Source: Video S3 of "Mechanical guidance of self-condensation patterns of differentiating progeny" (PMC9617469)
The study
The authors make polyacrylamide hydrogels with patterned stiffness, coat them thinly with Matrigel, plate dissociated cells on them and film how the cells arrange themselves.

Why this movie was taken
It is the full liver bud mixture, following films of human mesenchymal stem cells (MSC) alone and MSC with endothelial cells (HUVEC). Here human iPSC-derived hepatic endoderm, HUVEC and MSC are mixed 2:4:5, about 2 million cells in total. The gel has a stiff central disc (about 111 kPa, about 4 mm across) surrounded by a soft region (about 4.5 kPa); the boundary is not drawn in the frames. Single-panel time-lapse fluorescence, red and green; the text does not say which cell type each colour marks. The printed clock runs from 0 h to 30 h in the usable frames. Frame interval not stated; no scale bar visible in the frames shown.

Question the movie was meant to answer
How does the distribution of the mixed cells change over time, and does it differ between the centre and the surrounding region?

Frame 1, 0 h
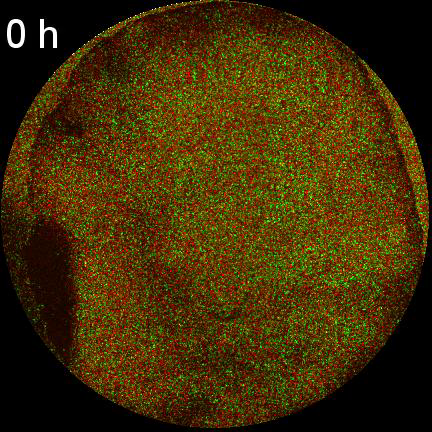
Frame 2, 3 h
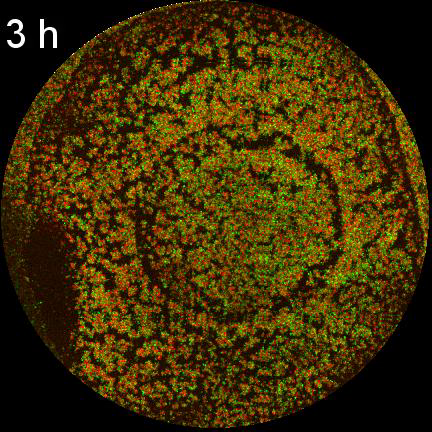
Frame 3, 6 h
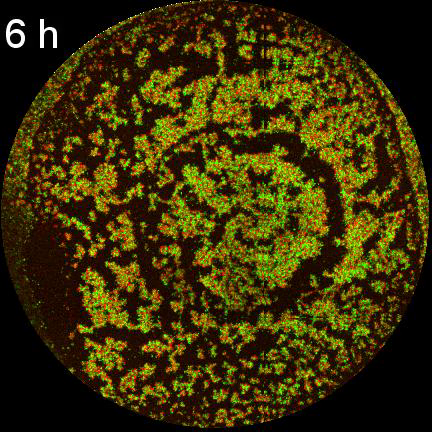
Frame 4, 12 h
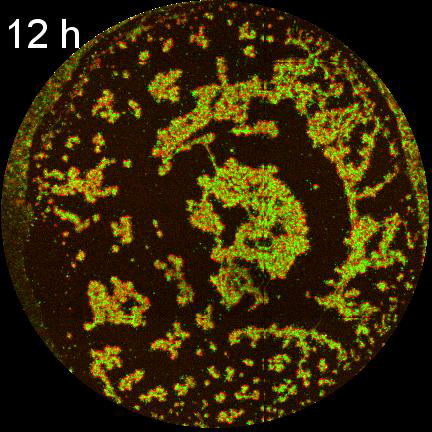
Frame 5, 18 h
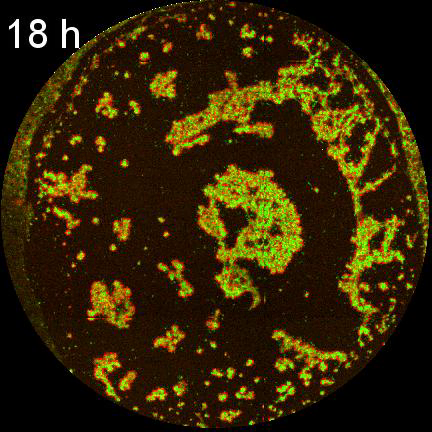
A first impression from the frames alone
The cell layer parts along a ring before the centre visibly contracts. Seen: by 3 h an incomplete circular gap borders a central layer that is still fine and continuous. The central rim draws in clearly only by 6 h. The earlier notes record that the carpet was already a few per cent fainter along this circle at 0 h. Inference: the gap starts as a local failure at the boundary, not as a by-product of the whole centre shrinking. Candidates are tension concentrated at a stiffness step, cells vacating the boundary, or a small gel step that thins seeding. If mechanical, a stiffness edge would act as a preset tear line that isolates a tissue territory.

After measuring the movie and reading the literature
Mixed liver-bud cells part along a ring
In the one film of mixed liver-bud cells, a ring-shaped gap opens within three hours, before the central patch pulls in, as the authors already report, and it follows a line that was already slightly dim when filming began.

When hepatic endoderm, endothelial and mesenchymal cells are spread over a gel with a stiff central disc, the carpet parts along a ring within 3 h. This is seen in one of one liver-bud movies. What causes it cannot be tested here: there is no stepped uniform-stiffness gel, no force or surface map, and nothing between 0 and 3 h.

The observation itself is sound. The ring is a 28% dip at 3 h and 43% at 6 h, and all 12 sectors are negative in both channels at 3 h. It is incomplete, with 74% of its length dark at 3 h. The order also holds: at 3 h each edge is about 5 px from the midline and the centre is still finer than the surround, while by 12 h the inner edge has withdrawn about 24 px. Shrinkage of the whole centre is therefore an unlikely first cause.

A dip of about 6% already lies on this path at 0 h. Testing the other movies changed my reading. In all three, the deepest 0 h circle lies at or near the disc seen later, with 11, 12 and 12 of 12 sectors negative. The match was made by eye after the fact, and the dip could be fewer cells, a small surface step or optics. Yet a gap opens in only one of the three, so the line is not sufficient. The mixtures differ, but so do the gels, one movie each. The paper links separation to lower MSC ratio.

The direction of cell movement stays open. At 3 h the outer bank gains about twice as much per pixel as the inner, and in 9 of 12 sectors it gains more, but 4.3% of displaced paths do as well. By 6 h raw signal over the whole disc has risen and over the surround has fallen, which suits inward movement. Fluorescence is not cell number, and display scaling is unknown.

The finding is in the source paper. The text describes a signal-free ring along the boundary in myoblasts at about 4 h and separation at the boundary for this mixture. Fig 5A marks it with an arrow at 3 h; Fig 3B and the graphical abstract draw it before contraction. The authors favour migration first, contraction second. In their myoblasts blebbistatin did not fully block condensation, which weakens a pure tension tear. Tear-then-dewet behaviour is known in smooth muscle sheets.

What is left is modest: an unreported faint ring at 0 h in three of three movies, which makes a surface or seeding control at the mask edge worth doing.

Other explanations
1. Migration toward stiffness at the edge, the authors' account, about 25%. For: formin inhibitor, paclitaxel and calcium removal suppress the early step in myoblasts; whole-disc raw signal rises by 6 h. Against: the outer bank gains at least as much as the inner at 3 h, though this is weak; the authors say the gradient is below the MSC durotaxis threshold.
2. Pure tension tear at a stiffness step with no pre-existing thinning, about 15%. For: both banks gain; such tearing is known in muscle sheets; Fig S1b shows the disc rim stiffer than its middle in one gel profile. Against: the 0 h line; blebbistatin did not abolish condensation in myoblasts and ROCK inhibition left it asymmetric; the more contractile MSC movie shows no ring.
3. By-product of whole-centre shrinkage, under 10%. Against: the inner edge is only 5 px from the midline at 3 h.
4. Gap as optical or stitching artefact, under 3%. Against: both channels, circular, moves and deepens. The 0 h dip alone could still be optical (lensing at a gel step); this cannot be excluded.

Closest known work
Nearest: PMC9617469 (source, opened): same movie, same ring, same order; explains it by migration then contraction. Next: PMC10008632 (passages opened): contractile smooth muscle sheets open holes like brittle fracture, then dewet into clusters; no stiffness ring in the passages read. PMC8786814 (passages opened): theory of cohesive monolayers on stiffness gradients, edges can retract; no layer parting at a step in the passages read. PMC10543314 (passages opened): monocyte domains on soft gels, not a boundary gap. PMC3798417 (abstract only): durotaxis needs a threshold gradient. Left as new: only the faint 0 h ring in 3 of 3 movies and its relation to the later gap.

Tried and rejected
My first version said the outer bank gained about five times the inner. Per pixel and field-normalised it is about two times, 4.3% of displaced paths match it, and the 6 h raw totals point the other way; it is no longer used as strong evidence. My first version also called the 0 h circles in the other movies arbitrary; restricting the search to the interior and overlaying later frames showed they sit at the later disc. A sector bootstrap was too generous compared with displaced paths. Single-circle fitting was replaced by a traced path (radius 75-104 px). Absolute size was not used, as the Fig 5A scale bar would make the ring larger than 4 mm. Searches 22-24, 29-31, 35 and 37 showed no other report of a ring gap at a stiffness edge.

